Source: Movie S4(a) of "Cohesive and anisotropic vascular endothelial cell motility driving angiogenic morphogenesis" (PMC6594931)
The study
The authors culture pieces of mouse aorta (C57/B6Ncr mice, no mutation stated) in type I collagen gel with VEGF spread uniformly in the medium. Endothelial cells form a sheet around the explant and branches sprout from it. The authors film and track single cells in these branches and compare their movement with a mathematical model.

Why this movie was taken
It belongs to the aortic sheet removal assay. On day four or five the explant and its cell sheet are cut away with a scalpel and fresh gel and medium are added, leaving isolated branches that receive no cells from the sheet. Single greyscale confocal fluorescence panel, 10x objective; bright spots are nuclei stained live with SYTO 16, which the authors use to label endothelial nuclei selectively. Cell outlines are not labelled. Movies S4(a) to (e) show different parts of isolated branches. Frames were taken every 3 or 5 min (which one is not stated for this movie; 103 frames). No clock or scale bar; the time since excision and the position of the cut are not marked.

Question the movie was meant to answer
How do individual endothelial cells move, and what do the branches do, when no cells are supplied from the sheet?

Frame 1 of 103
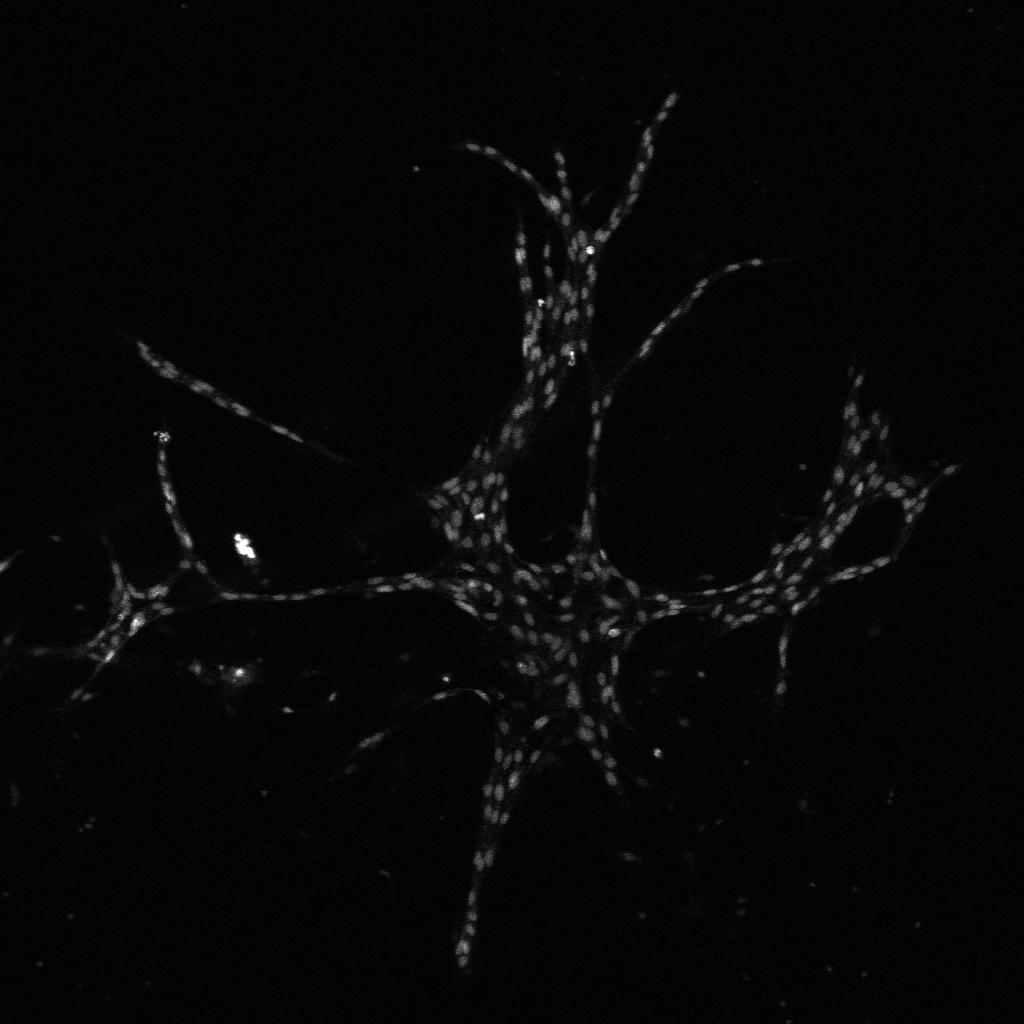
Endothelial cells from a mouse aorta have built this branched network in type I collagen. In such cultures VEGF activates the cells, which invade the matrix while adhering to their neighbours, and cells migrating in from the sheet around the explant help branches lengthen. Here that source has been cut away, so a branch can extend only by drawing on cells already present, by spreading them thinner, or by division. VEGF is supplied uniformly, so the medium imposes no outward gradient, though cells may create local ones by consuming it. Tracking nuclei will test whether cells still move toward the tips, reverse or change places.

At the start, the isolated tissue holds a substantial cell reserve: SYTO 16-stained nuclei crowd a broad central hub and the thick branch bases, where their orientations vary. In slender branches the nuclei elongate along the axis, often in single file, as expected of cells confined to a narrow cord. The upper-left branch joins the hub through a stretch nearly free of nuclei, probably bridged by stretched cell bodies or a collagen track; unlabelled outlines leave this open. A few compact, very bright nuclei may be dividing or dying cells. One frame cannot show direction of movement, or whether these cords have lumens.

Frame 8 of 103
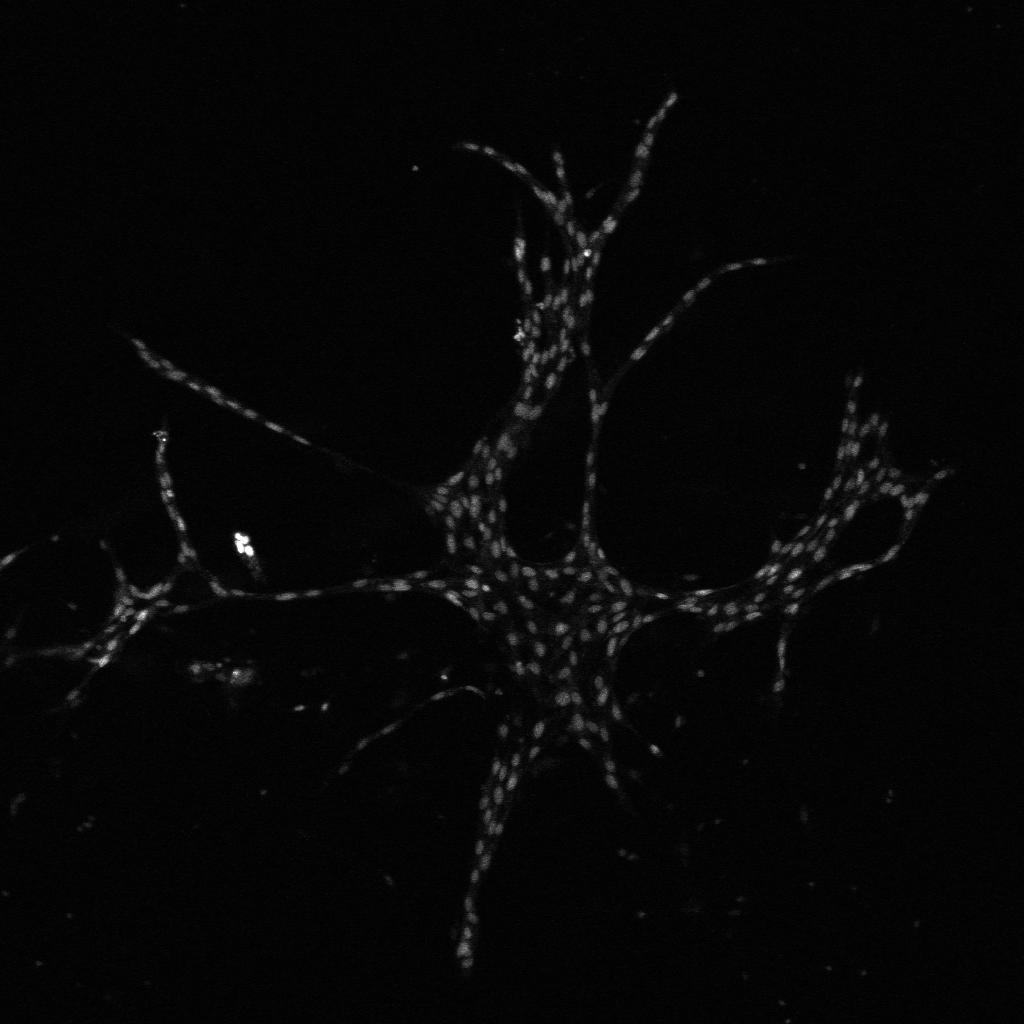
The isolated network is making at least one new cell of its own. A compact bar of SYTO 16-stained chromatin, where the hub narrows into the thick upper branch, holds its shape and then splits into two parallel bodies that soon dim. This is what a metaphase plate entering anaphase looks like, over the minutes mitosis normally takes, so one of the compact nuclei noted earlier was dividing. Along the left edge of that branch another nucleus brightens and breaks into a granular cluster, probably an apoptotic cell, so loss may offset some gain.

Cells shift among their neighbours in the hub and thick branches, although crowding makes individual paths there uncertain. One nucleus sits throughout at the upper-branch mouth of the thin link to the slender side branch and barely edges into it, so whether cells use such bridges is not yet shown. The tips barely advance over these 20 to 35 minutes, and the leading nucleus beyond the right-hand loop drops back: local rearrangement has not yet become elongation, and the short interval cannot show whether missing supply is the cause.

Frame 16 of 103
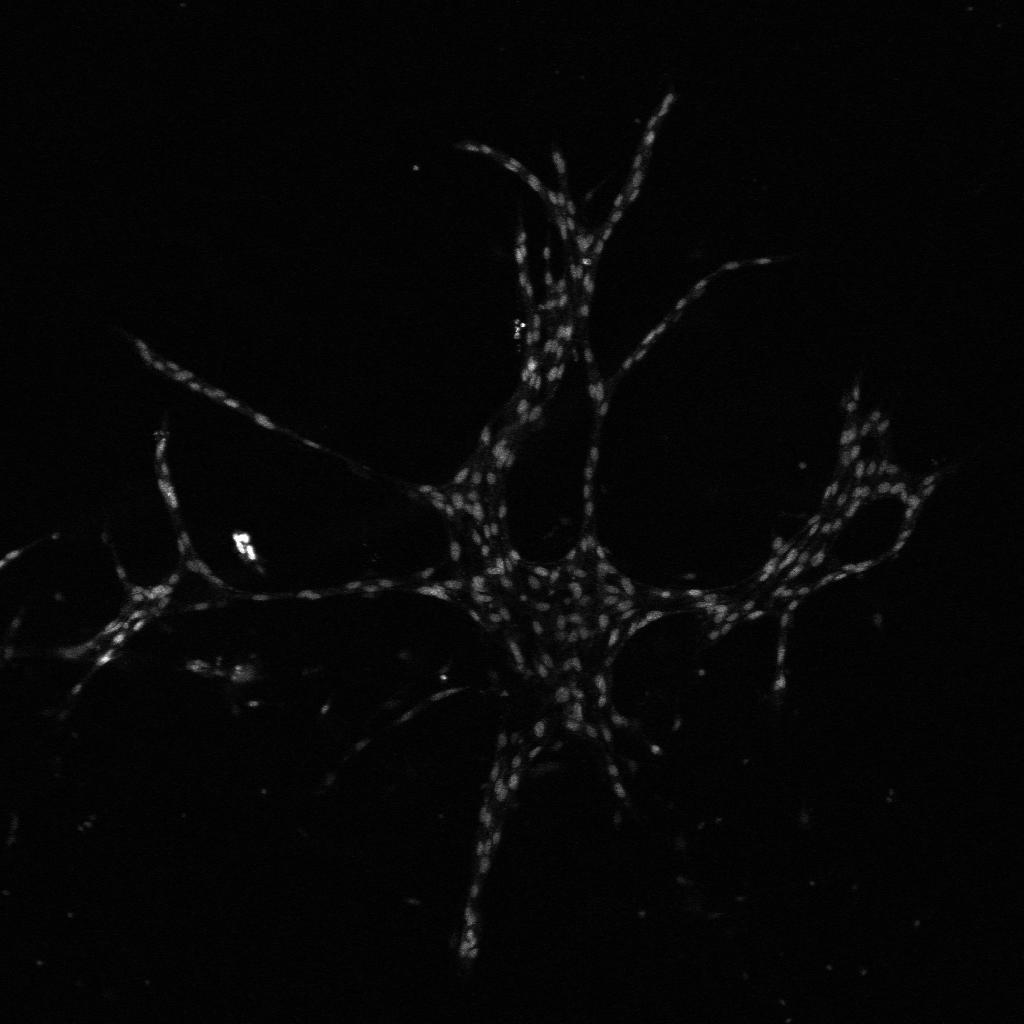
The isolated network is redistributing the cells it already has rather than lengthening. In the link joining the upper-left branch to the hub, cells approach each other from both ends. A faint body that lay on the link near the branch at the start has slid along it toward the hub, fastest in the first few frames, while a brighter nucleus leaves the hub corner and enters the link's mouth. The link is therefore a path used in both directions. The faint body is much dimmer than its neighbours, so it may be an endothelial cell out of focus or a different cell riding on the cord.

Movement elsewhere is mixed. In the slender strand rising from the hub, a pair of nuclei just below the fork edges outward, while leading nuclei of the right-hand loop and the lower branch end slightly farther back. A nucleus can slip backward while its cell's front stays attached, so this need not be branch retraction. Most tips hold their place, as expected if cells are shuffling along existing cords without net outward flow.

The granular cluster beside the thick upper branch stays fragmented and bright, strengthening the case for apoptosis.

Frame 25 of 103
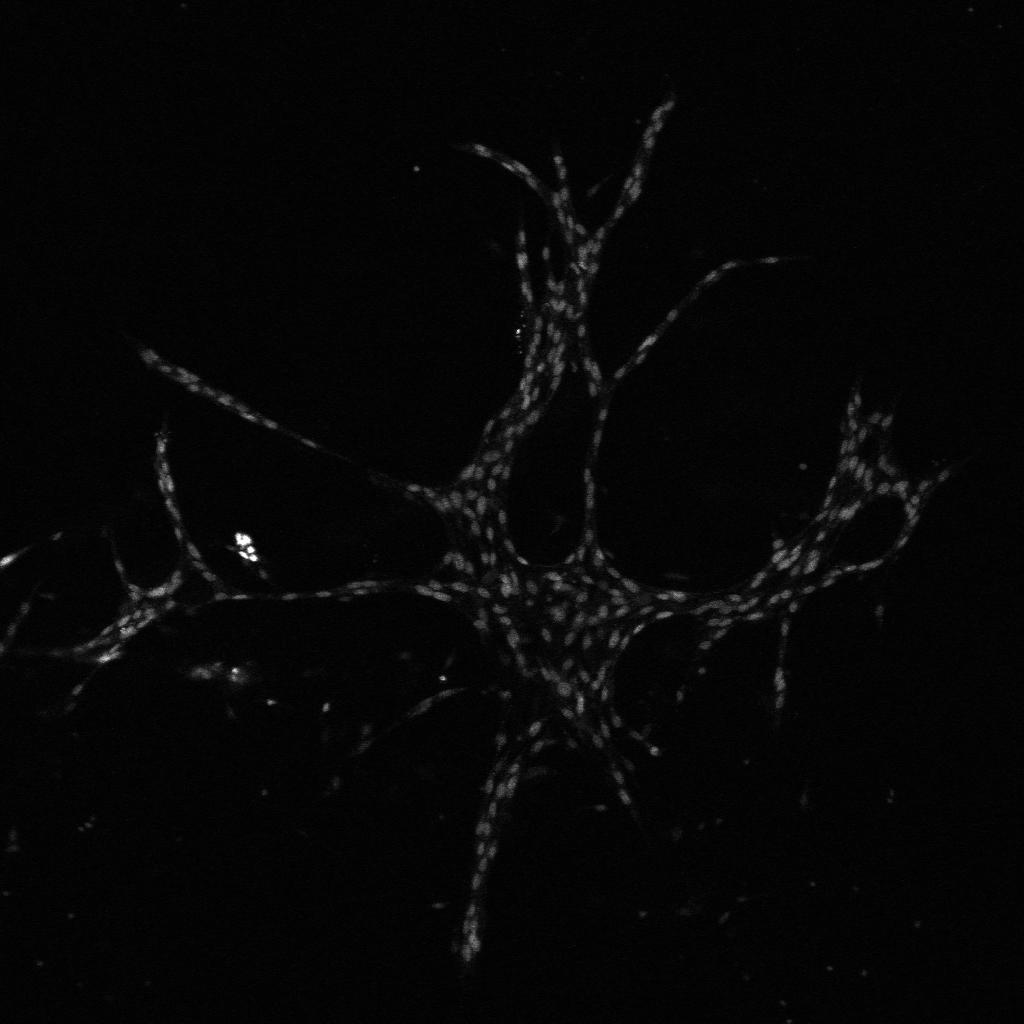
The isolated branches are diverging: cells press forward at some ends and drop back at others, so there is still no shared outward flow. In the upper-left branch the leading nuclei slip toward the hub, while a faint thread still reaches beyond them. That suggests the front cell stays anchored to collagen as its nucleus retreats, rather than the whole branch withdrawing. The link behind it also remains sparse. The front nucleus of the curved top branch drops back too. By contrast, the leading nucleus beyond the right-hand loop moves outward behind a faint extension, and two short lower branches edge forward.

In the thick upper branch, nuclei now look slimmer and better aligned, perhaps because cells are stretching along its axis, though focus may contribute. With uniform VEGF, such mixed behaviour probably reflects local adhesion, traction and neighbour contact. The granular cluster beside this branch dims as small fragments persist, fitting late apoptosis.

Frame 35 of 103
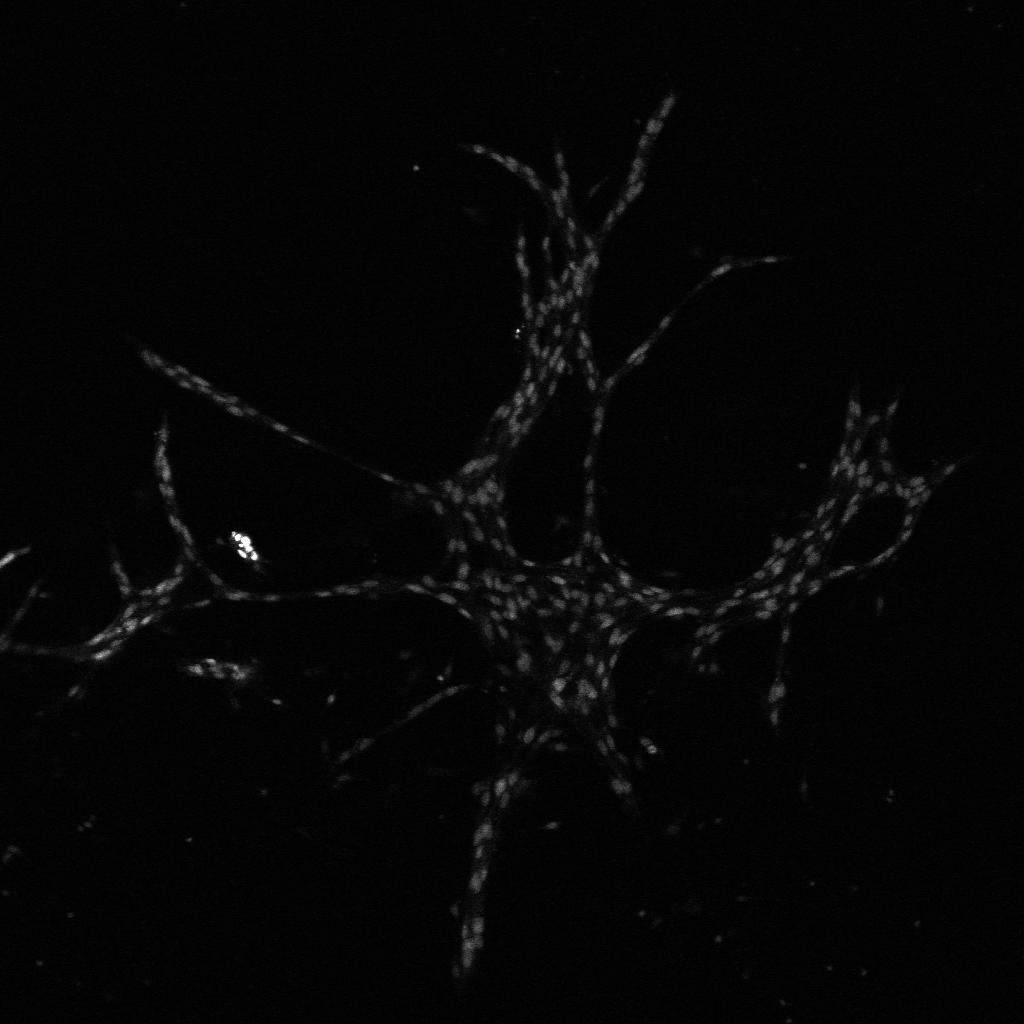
The isolated cords are spreading their limited stock of cells unevenly, so some stretches thin while their ends keep cells. In the slender side branch, nuclei near the fork slip back toward it while the outermost nucleus holds its place, opening a longer nucleus-poor stretch between them. Just behind the front, the third nucleus moves outward as the second moves hubward until the two overlap, so cells in one narrow cord are heading opposite ways. The lower branch also thins: its tip edges outward while few nuclei remain where it joins the hub. With no sheet to refill these gaps, stretched cell bodies probably keep the cords continuous, though unlabelled outlines cannot confirm it.

Movement is also reversible, but not everywhere. The short branch below the hub that had edged forward now draws its leading nucleus back, and a stubby sprout under the thick right-hand branch pulls in too. The longer short branch beside it keeps advancing by about a nuclear length, as does the leading nucleus beyond the right-hand loop over these 30 to 50 minutes. One of the short sprouts above that loop sharpens and reaches farther. Persistence therefore differs between neighbouring ends under the same uniform VEGF, which favours local control by adhesion and traction over a shared outward cue.

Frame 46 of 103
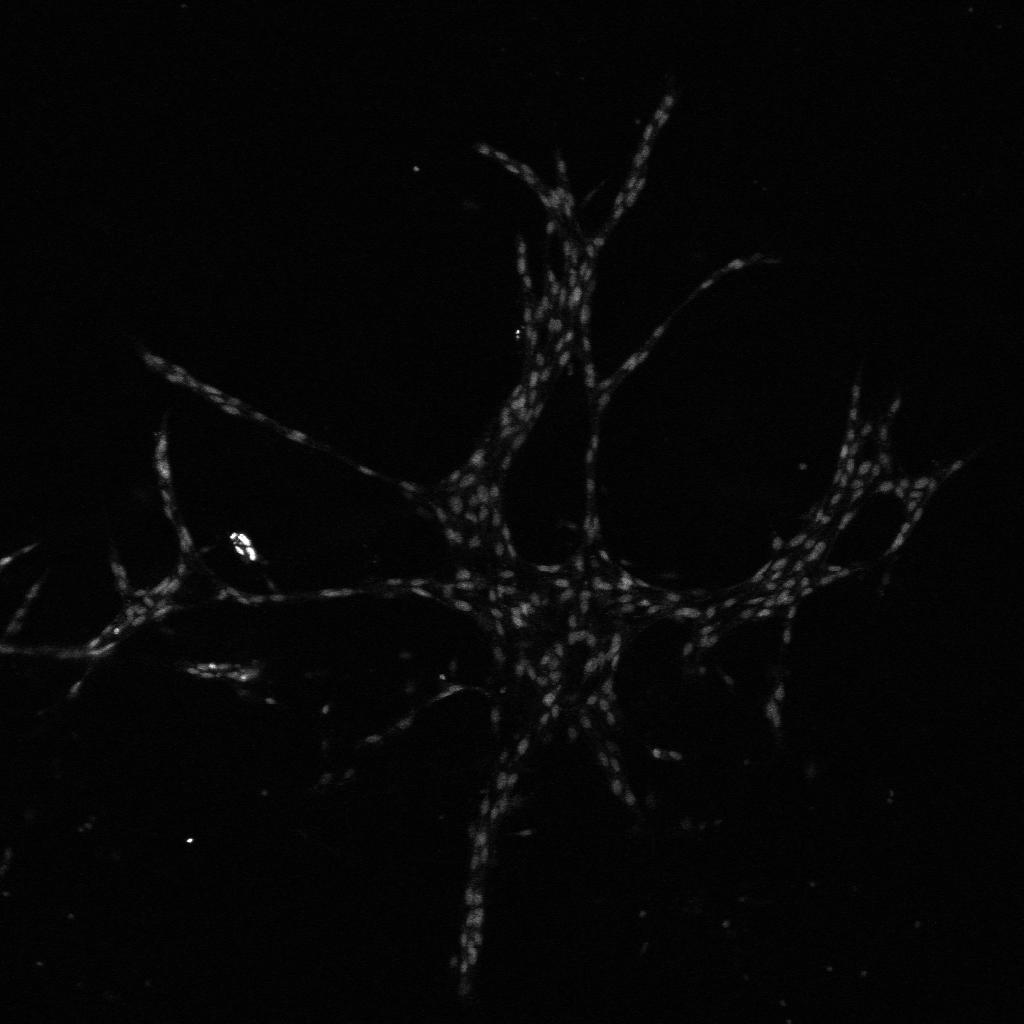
The front cell of the slender side branch is losing its place. Its nucleus held the lead until about frame 40, then drops back by almost two nuclear lengths in about five frames. The two nuclei that had been overlapping behind it have come out on opposite sides, and the outward-going one now reaches the former leader and lies over it. Cells in other angiogenic sprouts also migrate forward and backward and pass one another, a behaviour called cell mixing [PMC10667370]. Here such an exchange appears to be under way without the sheet. A faint body also bulges from the cord beside them, perhaps a dimmer cell leaving the branch.

The hub now appears to act as the lower branch's local cell reserve. Over these 33 to 55 minutes, nuclei form a more continuous file from the lower hub into the branch's formerly sparse base, while its leading nucleus moves farther into the gel. Either hub cells are entering the branch or cells crowded near its base are spreading along it; individual paths are not clear enough to decide.

Thinning shifts elsewhere: a nucleus-poor stretch opens in the lower arm of the right-hand loop, although nuclei persist on both sides. The short sprouts above the loop edge outward, while the curved top branch's leading nucleus retreats as nuclei gather near its base. Cells still share no outward direction. Nuclei in the lower hub border a sparser patch, perhaps a lumen or merely a gap; unlabelled outlines cannot distinguish these.

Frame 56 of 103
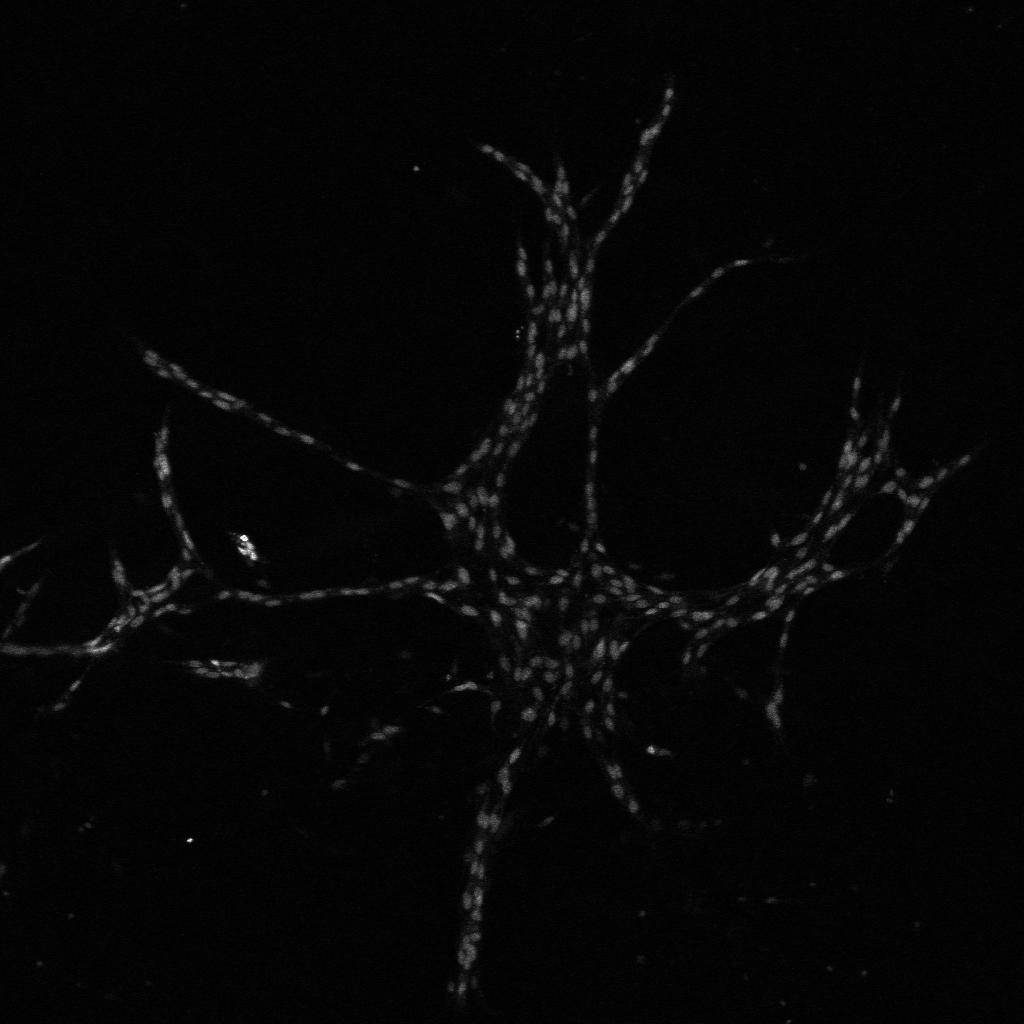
Two cells have now changed places at the front of the slender side branch. The overlapping nuclei separate, one edging outward as the new leader and the other continuing toward the hub. Passing fits their steady motion best, though two cells that met and turned back would look much the same while their nuclei overlap. The faint body that bulged from the cord comes away and lies free in the gel beside the tip.

Neighbouring cells also head opposite ways in the link to the upper-left branch. The outer of two well-separated nuclei slides toward the hub while the inner one, which came from the hub, moves outward, closing part of the gap. Each cell probably pulls on collagen and on its neighbours with its own polarity; a shared flow or simple retraction of the cord would have carried both the same way. The long cord to the left-hand cluster also fills into a more even file, probably from redistribution, though the source cells cannot be followed.

Several ends still gain ground: the leading nuclei of the upper-right branch, the process beyond the right-hand loop and a short left-hand sprout move outward, whereas the upper-left branch's leading nuclei barely change. Advance therefore remains possible without the sheet, but slow and local.

Nuclei now occupy the sparse patch in the lower hub, making it more likely a passing gap than a stable lumen.

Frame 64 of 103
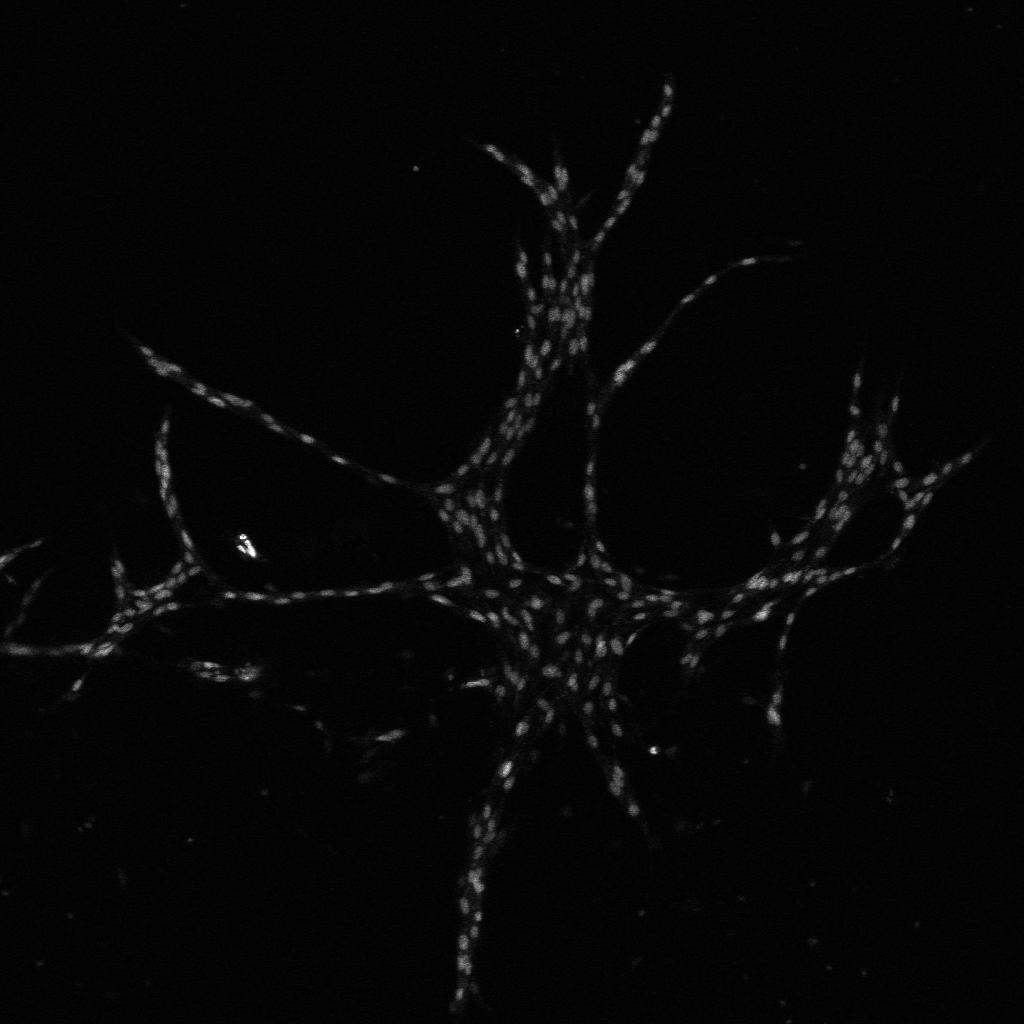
The new leader of the slender side branch advances alone. Its nucleus moves into the gel behind a faint process, while the two nuclei just behind it, including the former leader, keep moving toward the fork, so the space behind the front widens. The faint body that left the cord also travels outward, on its own line slightly ahead of the leader. In the strand below the fork, one nucleus comes down from the fork as another climbs to meet it, and a third drops hubward, over these 24 to 40 minutes. A uniform push from the hub would carry them all outward, so individual polarity fits better, with cell-cell contacts probably holding the thinned cord together.

Other ends also disagree. The upper-left branch's front nuclei edge outward behind a longer process, consistent with the idea that its leading cell stayed anchored during the earlier retreat. In contrast, the left-hand cluster's lower sprout draws its nuclei back toward its base. In the right-hand loop, nuclei press into the sparse lower arm, probably supplied by the neighbouring thick branch. Advance and retreat thus continue side by side without sheet supply.

